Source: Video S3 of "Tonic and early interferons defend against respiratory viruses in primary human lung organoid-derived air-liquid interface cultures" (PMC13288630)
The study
The authors grow primary human bronchial epithelial cells (commercial NHBE) as organoids, then differentiate them on porous membrane inserts at an air-liquid interface. The resulting cultures (HBE) contain ciliated, secretory, goblet and basal cells. They are infected with common cold viruses to study how the epithelium and its interferon responses deal with infection.

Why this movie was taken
It is one of three matching movies, one per virus (HRV16, HCoV-229E, HCoV-NL63), used to check the condition of infected cultures. This one shows an HBE culture 16 days after apical infection with human coronavirus 229E at an MOI of 0.01. It is live-cell imaging, a single panel that looks like transmitted light, with no labels, clock or scale bar in the frames shown. The 229E stock described in the methods carries GFP, but no fluorescence channel is mentioned for this movie. Frame interval, magnification and the exact microscope settings are not stated. No uninfected control is in this file.

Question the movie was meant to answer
What is the state of the cell layer and of ciliary activity at this stage of infection?

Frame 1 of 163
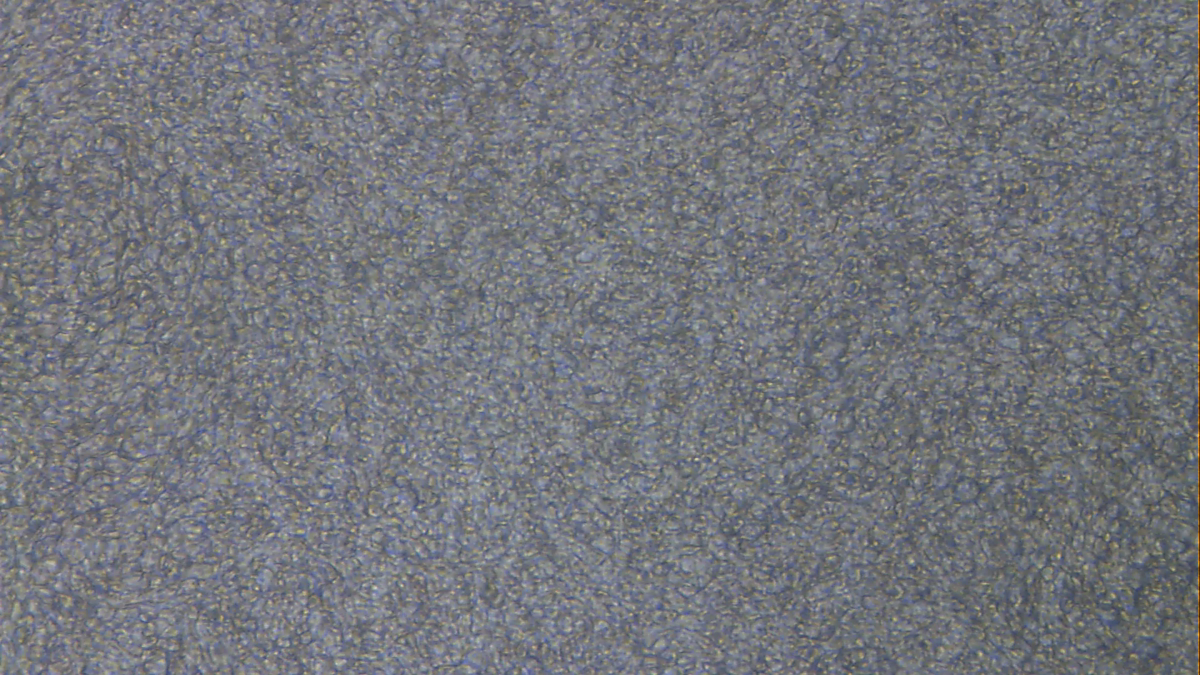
This bronchial epithelium covers its membrane as an unbroken sheet 16 days after 229E was added to its apical side. Tightly packed, cobblestone-like cell outlines fill the whole field, with no bare patches, open holes or clusters of rounded, detaching cells. Contrast comes from refraction through the whole layer, so this view cannot distinguish ciliated from secretory or goblet cells, or infected from uninfected ones, and a small gap or thinning could escape notice.

In such cultures, basal cells sit on the membrane and replace lost cells, secretory and goblet cells release mucus, and ciliated cells beat to move it. Tight junctions seal the apical side from the medium below. In other work, 229E enters through aminopeptidase N on the apical side and has been reported in both ciliated and secretory cells (PMC12456146), so the cilia could be at direct risk. Virus started at MOI 0.01 has had time for many replication cycles, so an intact sheet suggests that the tissue has tolerated, contained or repaired the damage, perhaps with help from interferon; this frame cannot separate these.

Ciliary activity is still unknown. Fine bright and dark grains cover the cells and may include ciliary tufts, but one still cannot show beating. A beating tuft should make its own cell flicker in place, with a rhythm of its own.

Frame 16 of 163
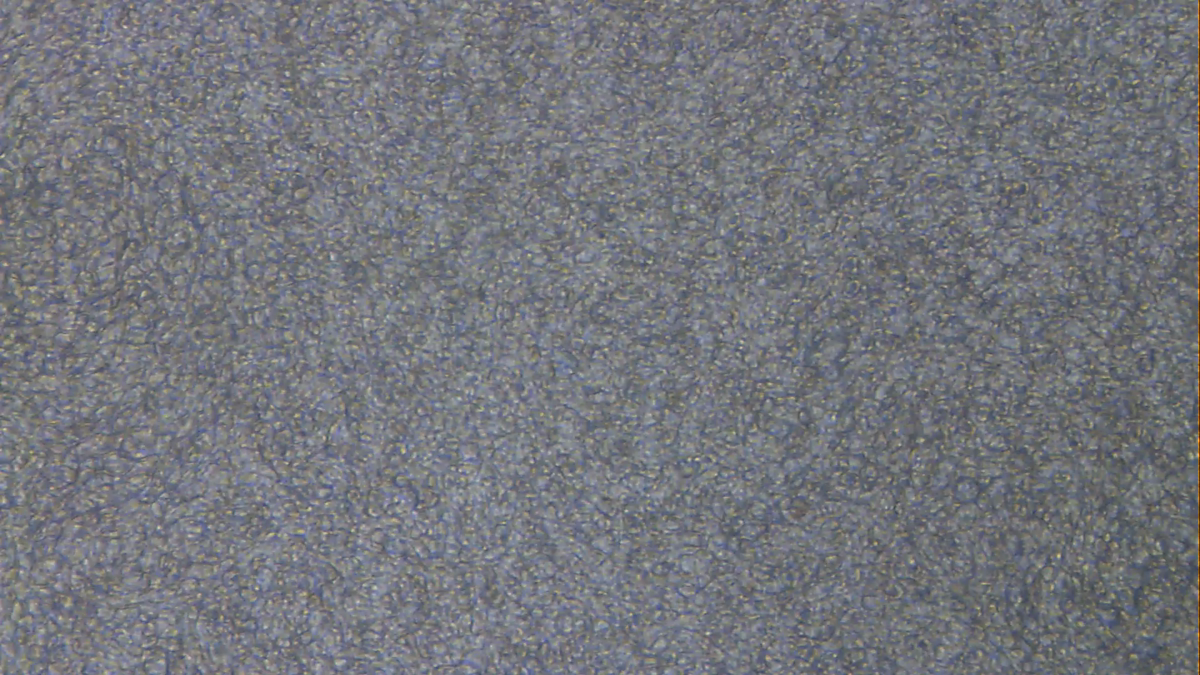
Ciliated cells are beating across this sheet. Many small patches, each only a cell or two wide, brighten and dim in place, completing a cycle about every three to six frames. Different patches keep different times, as tufts on separate cells would. Each stroke changes how the cell's apex refracts light, so the cilia show as a faint shimmer although no single cilium is resolved. The softening of the whole field in the last frame is compression, and the cilia beat on through it.

The epithelium keeps its cells in place: the same cobblestone outlines and darker patches persist, and no cell visibly rounds up, lifts off or leaves a gap. Junctions and basal attachments therefore still hold the sheet together, although the unknown frame interval may make this too short a window to judge slow shedding or repair.

Inside one larger rounded outline, a small refractile body at the rim begins to dim slowly, far slower than the flicker. No debris or mucus drifts across the surface, so the beating is seen but not what it carries.

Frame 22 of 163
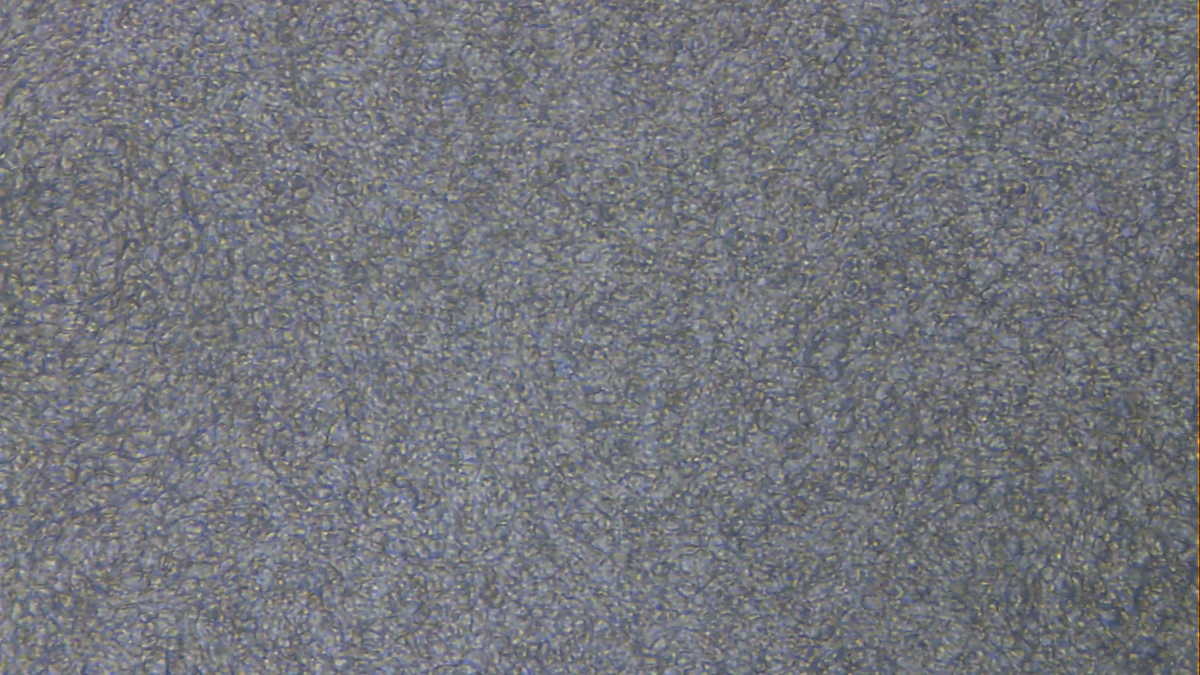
The ciliated cells keep beating. Over these few frames scattered patches go through one or two cycles each, neighbouring patches often at different rates, while their cells stay put. A single cilium is only about 0.25 µm wide, so what shows is the combined stroke of a whole tuft. Each tuft is driven by dynein motors and needs a steady supply of ATP, so these cells are alive and energised at day 16.

The epithelium keeps the same outlines and darker patches, with no cell rounding, extruding or opening a gap. At one rounded outline, two small refractile bodies become distinct on the rim within this interval. They could be mucus or secretory material moving into focus, but nothing here identifies them.

In other work on nasal epithelium, 229E infection disrupted ciliated cells and left some cilia beating abnormally. Regular flicker shows that cilia move; it does not show whether the stroke has a normal shape.

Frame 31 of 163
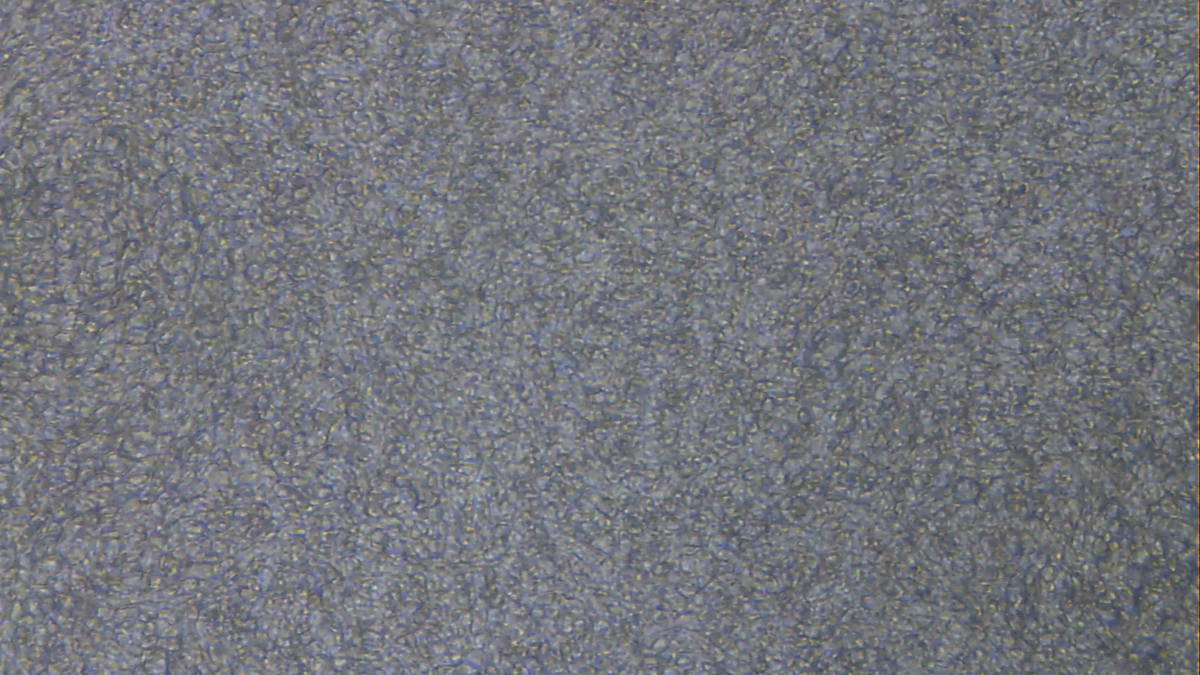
The ciliated cells beat on, each patch returning to the same phase of its cycle every three to six frames. Cilia on separate cells are coordinated only locally, and the patches do not flicker in step across the field. That mosaic separates real beating from the softening in the last frame, which strikes every cell at once, 15 frames after a similar one, and is compression.

The epithelium again holds still: cells keep their neighbours and none visibly rounds up or leaves a gap. No patch of cells slides or stretches toward a damaged site either. In other work, mature bronchial layers are "jammed", with cells locked among their neighbours, and stress or injury can set them moving collectively. This layer looks settled in that sense, though repair could be too slow to show here.

Two of the larger rounded outlines do change inside. In one, the rim body noted earlier fades; in another, a new refractile body brightens near the upper edge by the end of the interval.

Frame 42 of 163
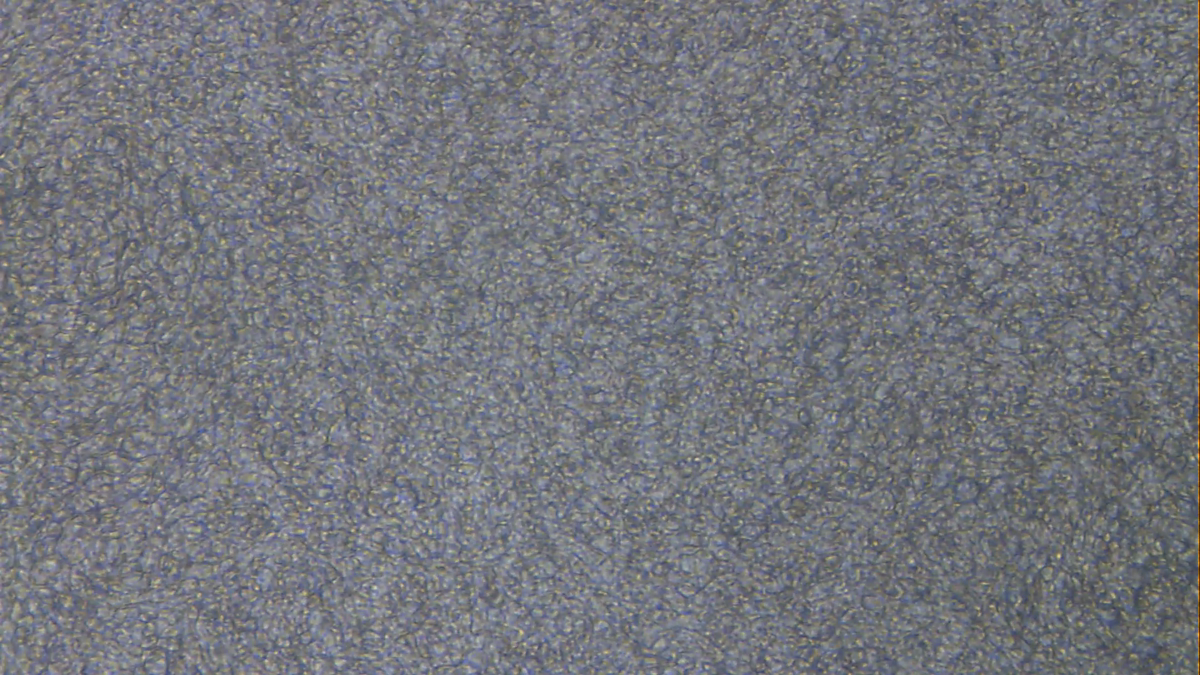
The ciliated cells continue to beat in scattered patches, each at its own steady rhythm. Between these patches lie areas with no detectable rhythm. Secretory and goblet cells, which carry no motile cilia, would look like that, but so would ciliated cells out of focus, beating weakly or bare of cilia.

The epithelium keeps its outlines and neighbours, and no cell rounds up, lifts off or leaves a gap. There is also no sign of cells merging into larger fused ones, though small fusions would be hard to see. In other work on bronchial cultures, SARS-CoV-2 made the barrier leak for a time while the layer stayed continuous (PMC8285531). The unbroken sheet here therefore leaves its barrier function untested.

Two of the rounded outlines hold bright refractile bodies through this interval, one near its upper edge and one as an arc along its rim.

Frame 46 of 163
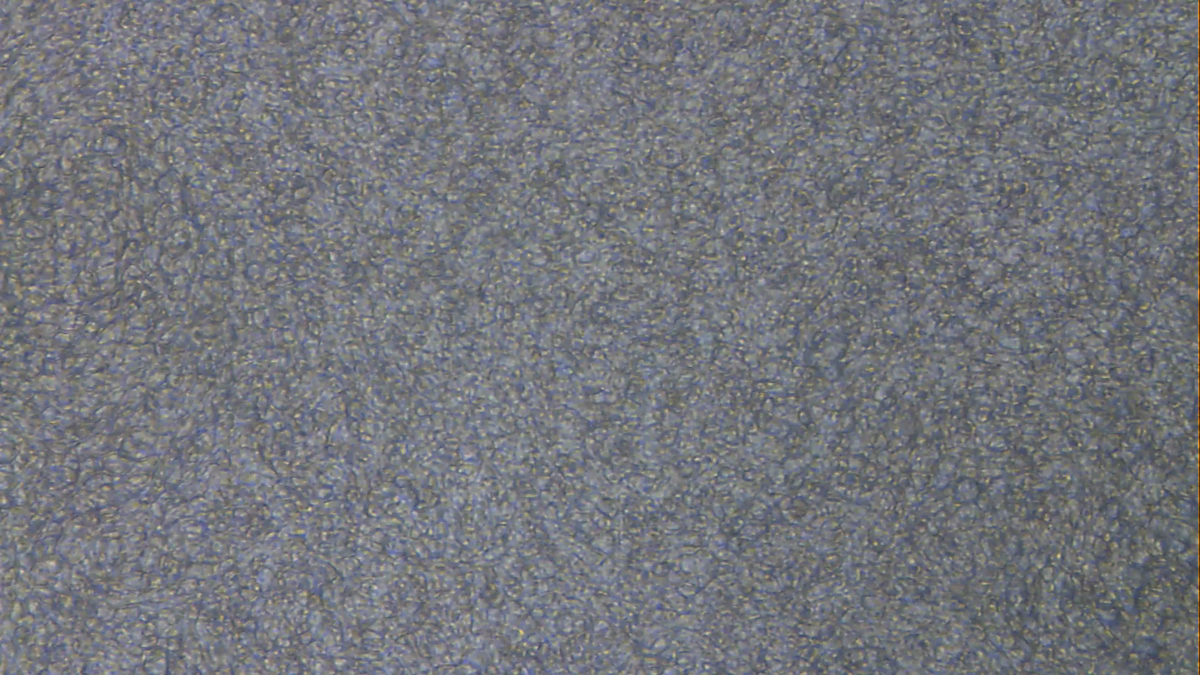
The ciliated cells are still beating: over five frames most active patches pass through about one cycle, in step with the rhythm they kept before. The whole field then loses contrast in the last frame, 15 frames after the previous softening. That is periodic compression and not a pause in beating, because cilia on separate cells would not fade together on so regular a schedule.

Cells keep their outlines and neighbours, and none rounds up, lifts off or opens a gap, so the sheet still looks settled and attached.

Compression also discards the faintest changes. Weakly beating tufts may therefore be hidden, and the patches that do flicker are a minimum for how many cells are moving their cilia.

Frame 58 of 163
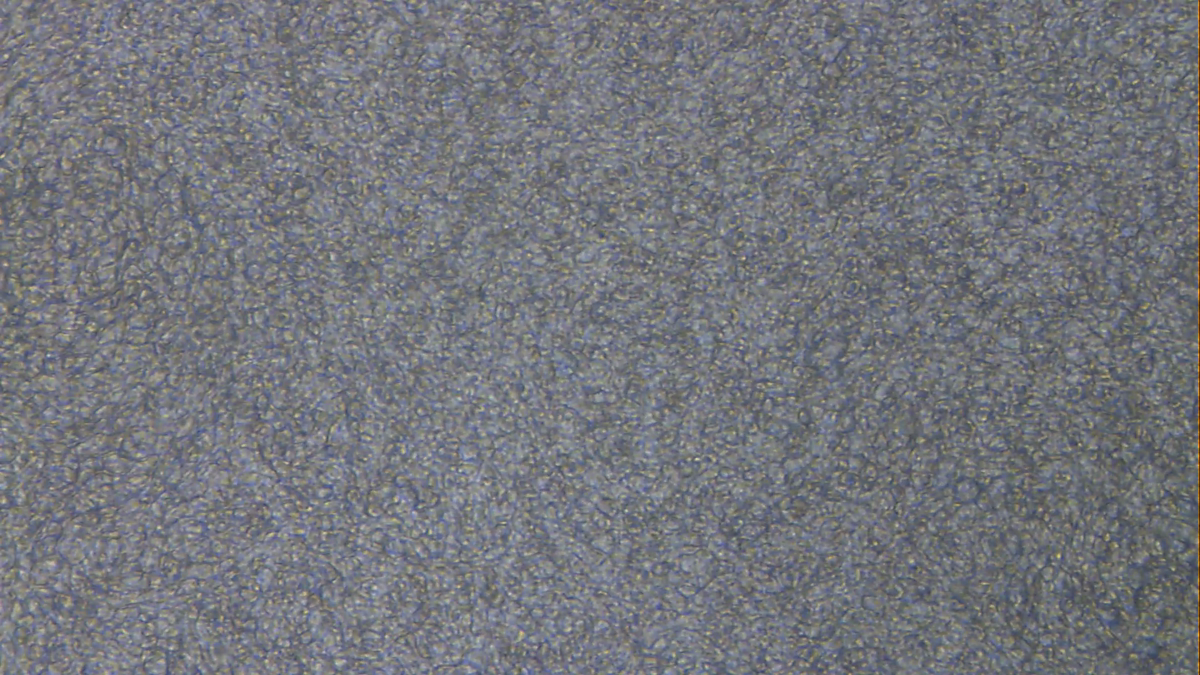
The ciliated cells keep beating through this interval, most active patches completing two to four cycles at unchanged rhythms. The grains on each cell therefore return again and again to the same appearance, which is what a repeated stroke produces.

The epithelium keeps its outlines and neighbours, and none of its cells rounds up, lifts off or leaves a gap. At the rounded outlines, the refractile body near one upper edge fades, while in another the bright arc shifts a little along the rim. Their slow, one-off change contrasts with the beat around them and suggests material moving in or above these structures, perhaps mucus stirred by nearby cilia.

In other work, basal cells and secretory progenitors replace lost ciliated cells over days to weeks, and new cells can close the surface before they grow cilia. The beating here shows that part of the layer is ciliated, whether those cells survived infection or were replaced. The quiet areas between could include such repair, but that is only a possibility.

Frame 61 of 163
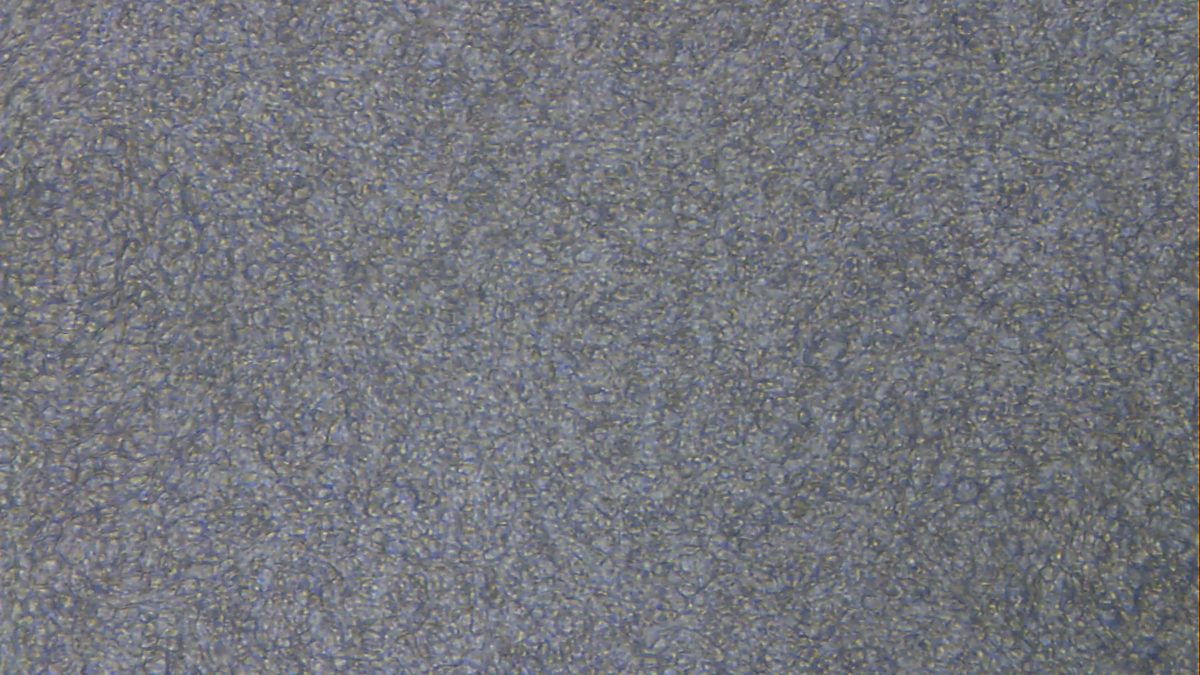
The ciliated cells continue their beat over these four frames, flickering as the rhythm of each patch predicts. The interval covers about one cycle at most, so it shows that beating goes on but adds nothing about its rate. Contrast drops across the whole field in the last frame, 15 frames after the previous drop. That is compression, and should not be read as cilia stopping or as mucus spreading over the surface.

Cells keep their outlines, neighbours and darker patches, and none rounds up, lifts off or leaves a gap, so junctions and basal attachments still appear to hold the sheet together.

In other work, clearing mucus also requires neighbouring cells to beat in a shared direction and the airway liquid to be suitably hydrated. With no mucus or debris carried along the surface here, the frames show beating but cannot test clearance.

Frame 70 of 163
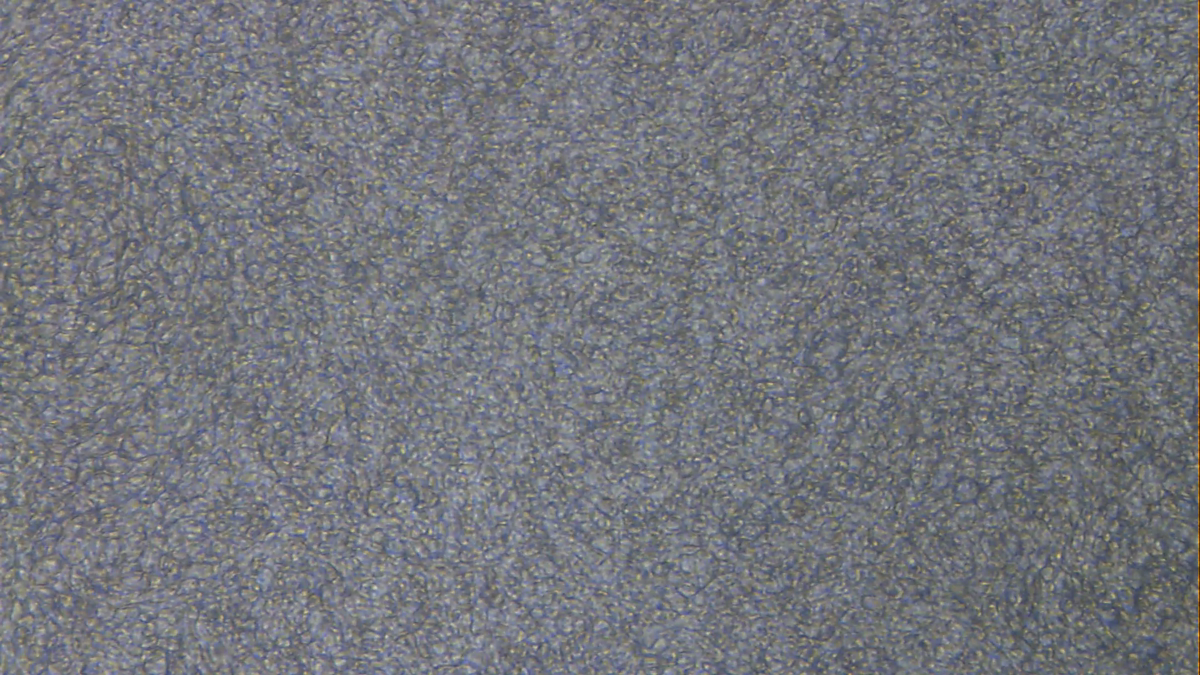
The ciliated cells beat on at steady rates, with neighbouring patches out of step. At one larger rounded outline the refractile arc slides downward along the rim during this interval, while the outline itself stays in place. It could be mucus or cell material pushed round by cilia, or the contents of a swollen or mucus-filled cell; without markers these are guesses. No such structure visibly bursts or spreads material over its neighbours.

Elsewhere cells keep their outlines and neighbours. In other work, goblet cells release mucin granules within seconds or less, while extruding a dying cell takes tens of minutes or longer. Beating that can be followed from frame to frame means the movie was probably recorded at or near ordinary video speed, and so lasts seconds. Its stillness then shows that the sheet is holding together at this moment, and cannot exclude slow cell loss at day 16.

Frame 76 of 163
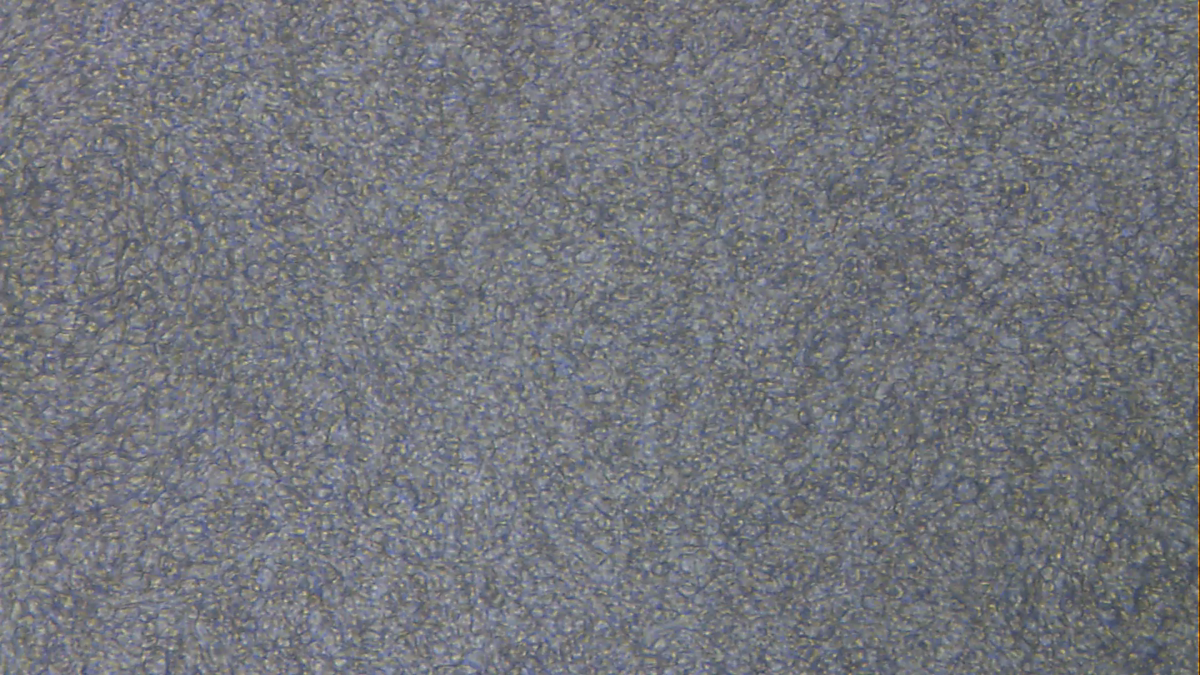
The ciliated cells keep beating, most active patches completing one to two cycles before the field softens in the last frame on the 15-frame compression schedule. The rhythm resumes in step on either side of these softenings, so the cilia are not slowing.

Cells keep their outlines and neighbours, and none bursts or leaves the layer. Within one rounded outline a new bright arc forms near the lower rim, a slow change unlike the beat around it.

Beating cells do not reveal how the tissue is handling the virus. In other work on nasal cultures, 229E strongly induced secretion of interferon-lambda (PMC12456146), and interferon induces antiviral genes in neighbours, which can limit spread without altering cell shape. Protected cells, uninfected cells and cells still releasing virus without dying could all look alike here. Distinguishing them would need viral titres, the GFP signal or interferon-response markers.

